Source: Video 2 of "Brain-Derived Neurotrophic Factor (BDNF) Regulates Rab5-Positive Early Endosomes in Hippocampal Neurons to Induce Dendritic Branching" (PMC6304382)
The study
The authors use cultured hippocampal neurons from embryonic rats to ask whether the growth factor BDNF affects endosomes carrying Rab5, a small GTPase of early endosomes. They use live confocal imaging, photobleaching, activity probes and measurements of dendrite shape.

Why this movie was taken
It is a photobleaching (FRAP) recording of one living neuron transfected with EGFP-Rab5 and stimulated with BDNF (50 ng/mL in the methods). The cell body was the bleached region. Single panel, inverted grey scale: EGFP-Rab5 signal is black, background white. EGFP-Rab5 can be cytosolic or on endosome-like vesicles. The display was deliberately oversaturated so that vesicles can be seen. The first frame appears to be before bleaching and the last after it. The paper describes a cell body and a primary dendrite in the matching figure. The methods give post-bleach images every 7.3 s for 300 s; that this applies to this file is likely but not stated. No clock or scale bar is visible in the two frames seen.

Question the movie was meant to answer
After the cell body is bleached, do EGFP-Rab5 vesicles move in the dendrite and cell body, and if so, where and in which direction?

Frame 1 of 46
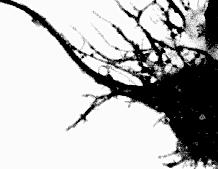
A hippocampal neuron fills its cell body and primary dendrite with EGFP-Rab5, the GTPase that organises early endosomes. From other work, GTP-loaded Rab5 sits on endosome membranes and recruits effectors for tethering and fusion, while GDP-Rab5 is extracted by GDI into a cytosolic pool. Dynein and kinesins carry early endosomes along dendritic microtubules, whose mixed polarity allows travel both toward and away from the soma. BDNF activates TrkB, whose internalised receptors can enter this compartment.

Bleaching the cell body will destroy its fluorescence without removing the protein, so labelled Rab5 reappearing there must come from unbleached regions. Discrete moving puncta would indicate vesicle transport, whereas a smooth return would suggest cytosolic diffusion.

The neuron appears to be still unbleached: its soma and the thick dendrite leaving it are uniformly saturated, so vesicles inside cannot be separated from cytosolic Rab5. The dendrite gives off a short side branch near its base, and a mesh of finer processes lies beside the soma, some possibly belonging to a neighbouring cell. A few small signal-poor spots in the soma could be vacuoles or organelles that exclude Rab5, though the thresholded display could also produce them. One frame cannot show movement or a BDNF effect.

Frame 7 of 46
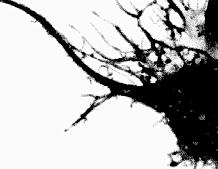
The neuron has not visibly been bleached yet: EGFP-Rab5 still saturates the soma and primary dendrite, so single endosomes stay hidden and there is no recovery to follow. Even so, the dendrite's outline suggests that something bulky is travelling inside it. A veil-like bulge far from the soma shrinks while a swelling beside it creeps somaward through frame 5, steps clearly closer by frame 6 and holds there in frame 7. A large endosome cluster or a moving pocket of cytoplasm could push the membrane out like this, although a travelling actin ruffle would look similar.

Elsewhere the surface remodels. A swelling near the dendrite base flattens by frame 2, and fine spikes later appear on the opposite side of the shaft. At the lower edge of the soma, two protrusions become linked into a loop by the second frame, which then shortens toward the cell. This is probably actin-driven turnover of filopodia and small ruffles, filled by cytosolic Rab5. Without an unstimulated comparison, none of it can be assigned to BDNF.

The larger signal-poor spot in the soma stays in place, as does the patch at the dendrite base, favouring real Rab5-excluding structures over random noise.

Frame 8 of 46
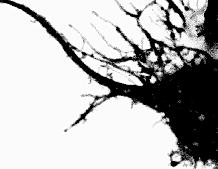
The neuron remains unbleached in this frame, with EGFP-Rab5 saturating the soma and primary dendrite, so endosome traffic inside them is still hidden. No discrete punctum can be followed entering or leaving the soma, and the swelling on the distal shaft stays where it was.

The change is confined to the thinnest processes. In the gap between the dendrite and the process running alongside it, one limb of a delicate arched filament fades while the small branched tangle beside it persists. Along the lower soma edge, a small protrusion encloses a tiny clear loop, and a whisker near the dendrite base looks more continuous with the cell. Such small reshaping fits actin-driven filopodia bending and touching, with Rab5 probably marking them as cytosolic filler, although processes this faint could also drift in and out of focus.

Thicker processes and the side branch hold their positions, as expected for microtubule-supported neurites. The larger signal-poor spot in the soma and the patch at the dendrite base also persist, while smaller spots flicker, so only the first two are good candidates for Rab5-excluding organelles.

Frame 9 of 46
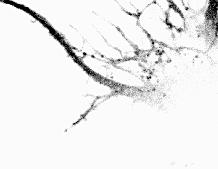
The laser has now bleached the soma, destroying the fluorescence of its EGFP-Rab5 while the protein and cell body presumably remain. The soma drops from saturation to background within one frame interval, far too abruptly for endosome export.

The loss extends beyond the soma in a gradient: the dendrite base is pale and grainy, while the distal shaft stays saturated. The side branch also keeps more signal toward its outer part than at its base. This fits a mobile cytosolic Rab5 pool, with bleached molecules diffusing out and fluorescent ones diffusing in during the bleach, although stray laser light at the edge could contribute.

With that haze reduced, discrete puncta stand out: beads along the thin process beside the dendrite, a cluster next to the soma, and two faint spots at the dendrite-soma junction. These are probably Rab5 endosomes, whose membrane-bound Rab5 escapes the diffusive loss, but thickened varicosities could look similar. One post-bleach frame cannot show their direction of travel.

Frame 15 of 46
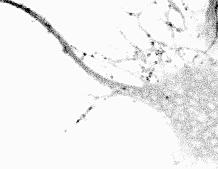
The soma is regaining fluorescence mostly by exchange of soluble Rab5 with unbleached regions. A diffuse haze spreads through the soma from the first frame after the bleach, rising fast and then more gently, while the saturated dendrite pales outward from its base, as expected if bright molecules diffuse in and bleached ones diffuse out. Repeated imaging may add some fading. Pale round patches in the refilled soma are probably organelles that exclude Rab5.

With the dendritic haze thinned, a dark punctum, probably a Rab5 endosome, runs along the shaft past the side branch toward the soma in frames 10–12. A spot then stays just beyond the branch through frame 15. The runner looks double at frame 12, and frame 13 alone shows another spot farther in, so it may have split or two endosomes may have briefly separated. Directed travel suggests motors, though mixed microtubule polarity leaves the motor uncertain. At the junction, two slower puncta give way to one spot by frame 13, by fusion, overlap or focus loss, and it steps into the soma's edge.

The side branch and fine processes lose diffuse signal yet keep their puncta, supporting membrane-held Rab5. A mid-shaft bulge jumps somaward by frame 10, then holds.

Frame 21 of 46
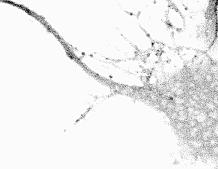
Directed transport toward the soma continues while soluble Rab5 keeps equilibrating: the soma's diffuse signal deepens more slowly than before, the proximal dendrite becomes more like it, and pale, probably organelle-filled patches stand out more clearly.

The Rab5 punctum paused just beyond the side branch holds through frame 17, then blurs and may edge somaward in frames 18 and 19. Meanwhile a spot appears at mid-shaft at frame 18 and level with the side branch at frame 19. At frame 20 one sharp spot sits at the junction. It could be the paused endosome resuming, as the authors' labelled version of this recording joins them, or the newcomer on a fast run; either way a motor-driven advance is likely. Entry is not resolved: frame 21 shows only a faint streak beside the somatic spot.

The endosome at the soma's edge jitters, then creeps slightly inward, fading after frame 18. Tethering or crowding where microtubules spread out could slow it; bleaching or defocus could dim it.

The mid-shaft bulge slides somaward again from frame 17, suggesting a mobile endosome cluster or swelling. Puncta in the side branch and most fine processes largely stay put.

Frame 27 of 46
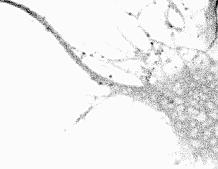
A Rab5-rich cargo keeps moving along the dendrite toward the soma, bulging the shaft as it goes. The mid-shaft swelling and the dark punctum at its edge advance together, with their largest step between frames 22 and 23 and shorter ones to frame 25; the punctum stalls at frame 26, then moves ahead again to just short of the side branch. The shaft narrows behind it, while puncta in neighbouring fine processes stay put, arguing against drift. This uneven, one-way progress suggests a large endosome or cluster pulled by motors, probably pausing when motors detach or meet obstacles, though a travelling pocket of cytoplasm carrying vesicles is possible. At frame 26 its signal looks looser and divided; separation, rotation or defocus could explain that.

The Rab5 spot just inside the soma, the one followed in from the junction, stays almost still through frame 25, then dims, through defocus, bleaching or loss of Rab5. A fainter spot flickers on its dendrite side at frames 23 and 24 and might be a newer arrival. The soma's diffuse signal still rises, but by only about half as much as over the previous six frames, so soluble exchange is slowing.

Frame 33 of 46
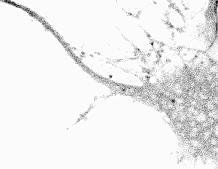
The Rab5 cargo passes the side branch toward the soma after a pause. Its punctum stays nearly still through frame 29, edges forward at frame 30, then jumps to the branch base by frame 31. At frame 32 it is barely detectable, and a spot slightly farther in at frame 33 is probably the same endosome. This is the same place where the earlier endosome paused, so the branch point may hold endosomes back. The bulge advances with the punctum until it merges with the wider dendrite base, leaving a smooth, narrow shaft behind. The neighbouring bright punctum outside the shaft stays put, so the whole cell is not drifting. This pause-and-run pattern fits intermittent motor engagement, with tethering or crowding perhaps prolonging the stops.

Inside the soma, the Rab5 spot sharpens at frame 29 and then barely moves. Its return to brightness weakens the earlier suggestion that bleaching dimmed it: refocusing is likelier, though Rab5 recruitment, fusion or a different endosome is possible. A near-stationary spot suggests tethering or confinement. Diffuse somatic signal creeps up by less than a tenth, so soluble Rab5 exchange is slowing further but is not finished.

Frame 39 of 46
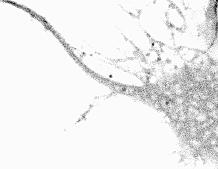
A third Rab5 cargo comes in from the distal dendrite and runs toward the soma. A dark patch appears at the far visible end of the shaft at frame 36 and lies nearer the soma in each frame through 39, taking long steps of similar size. A separate dense patch, already in the shaft at frames 34 and 35, is still in its old place as the newcomer reaches and passes it, so it is probably a resident cluster. Such a steady one-way run is expected of motor transport, not of diffusion.

Rab5 endosomes nearer the soma mostly linger, and the one inside it even backs up toward the dendrite. This spot jitters, stepping dendrite-ward at frame 35 and returning by frame 36, then shifts toward the dendrite again in frames 38 and 39, dimming as it goes. The neighbouring punctum outside the shaft stays fixed, so the cell is not drifting. Such reversals fit loose tethering or opposing motors; one short net shift is not proof of sustained outward transport.

The endosome at the dendrite base stays there, flickering in contrast, probably through focus or noise, so its run has paused short of the soma. Diffuse somatic Rab5 rises only slightly, as expected when soluble exchange nears its end.

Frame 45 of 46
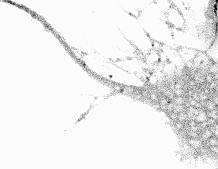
The third Rab5-rich cargo keeps running along the dendrite toward the soma. It advances in every step, but more slowly at first than when it came in: short steps to frame 41, a slightly longer one into frame 42, a step more than twice as long between frames 42 and 43, then a moderate pace. It tightens into a compact spot, still short of the side branch. Such one-way, uneven movement fits microtubule motors acting on one endosome or a small cluster, and not diffusion. Dynein is a candidate, but so is kinesin-1, which in hippocampal dendrites binds stable microtubules that lead it toward the soma (PMC5746200). A swelling farther out in the shaft stays in place and gains no signal after the cargo passes, so it is more likely a local feature than a dropped part of the load.

The endosome at the dendrite base only jitters, perhaps edging toward the side branch. The somatic spot fades, then sharpens slightly farther inward by frame 45, so its earlier dendrite-ward shift was local wandering, not export. The punctum outside the shaft remains fixed, and diffuse somatic Rab5 is now almost level. Without an unstimulated neuron, the inward bias cannot be credited to BDNF.

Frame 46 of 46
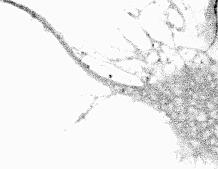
The third Rab5 cargo is still moving toward the soma as the recording ends, taking another short step along the shaft and remaining short of the side branch. This step continues its earlier inward run, while the punctum outside the shaft stays fixed, so intermittent motor-driven transport remains a better explanation than drift.

The endosome at the dendrite base moves no more than its usual jitter and has not been seen entering the soma. The somatic spot loses its sharp contrast; a faint grain nearby is no stronger than the surrounding noise, so defocus, loss of Rab5 or displacement cannot be separated. Diffuse somatic Rab5 and the larger pale patch are unchanged, consistent with settled soluble exchange around a Rab5-excluding organelle.

Overall, the clearest dendritic runs here head somaward, whereas somatic endosomes mostly wander locally. Soluble exchange probably supplied most of the recovery, with vesicles adding discrete Rab5 deliveries; whether BDNF drives this bias needs an unstimulated comparison.

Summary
Rab5 in this neuron behaves as two pools: a soluble one that diffuses, and a membrane-bound one carried on endosomes. Through frame 8, EGFP-Rab5 saturates the soma and primary dendrite, hiding single endosomes, but a swelling already creeps somaward along the distal shaft while fine filopodia-like processes remodel. The soma is bleached at frame 9, with loss grading into the dendrite base. By frame 15 (about 44 s later, if the likely 7.3 s interval applies) diffuse Rab5 has refilled much of the soma while the dendrite pales, which fits soluble exchange. The soma then darkens ever more slowly, and is almost level only from about frame 39 (about 220 s).

Against this thinner haze, a punctum runs somaward in frames 10–12 and stops just beyond the side branch until frame 17; a spot reaches the junction by frame 20. A larger cargo moves intermittently in frames 17–33 and stops at that same place. Another enters from the distal dendrite at frame 36 and advances to the end (frame 46, about 270 s). Somatic puncta mainly jitter. The uneven, one-way runs suggest microtubule motors. In HeLa and RPE cells dynein drives most long inward runs of Rab5 endosomes (PMC3167862), but in dendrites kinesin-1 is also biased toward the soma (PMC5746200), so the motor is open.

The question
Partly answered. Rab5-positive puncta do move after the bleach, and the clearest dendritic runs go toward the soma: frames 10–12, about 18–20, 17–33 and 36–46. The authors' labelled version of this recording (Video 3) also marks the dendritic tracks as somaward, and carries the first endosome through its pause into the soma at about frames 22–23; here that link is uncertain because a second spot approaches at the same time. The later cargoes stop short of the soma. One spot creeps from the junction into the soma, lingers, steps back (frames 35–39), then reappears slightly farther in by frame 45. I followed no clear outward dendritic run, though dim vesicles could be missed. BDNF cannot be credited: an unstimulated neuron in the same study (Video 4) also refills its bleached soma with diffuse Rab5, and different cells and oversaturated displays prevent comparing amounts.

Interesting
First, the shaft bulges around the large cargo and narrows behind it in frames 22–33. A similar swelling slides along the distal shaft from frame 1 and reaches the same mid-shaft position by frames 10–11, so this transport may predate the bleach. A large endosome cluster may deform a thin dendrite, or a pocket of cytoplasm may travel with it. Co-movement is fairly certain, the cause is not. Imaging a membrane marker and a soluble filler with Rab5, then inhibiting dynein or kinesin-1, would test this.

Second, two cargoes stop at one place just beyond the side branch (frames 13–17 and 32–46). The branch point may act as a holding site, but two cases are few; tracking many endosomes past branch points would test it.

Third, a punctum just outside the shaft is faint at frame 15, about twice as dark by frames 36–39, and fixed to the end while neighbouring processes fade. It could be an anchored endosome regaining Rab5 from the soluble pool, though refocusing or a new arrival is possible. Bleaching it alone, with z-stacks, would help.

Fourth, pale round patches persist in the soma, the largest in the same place before and after bleaching. They are probably Rab5-excluding organelles (moderate confidence), perhaps vacuoles or lysosomes. LysoTracker and mitochondrial markers would identify them.

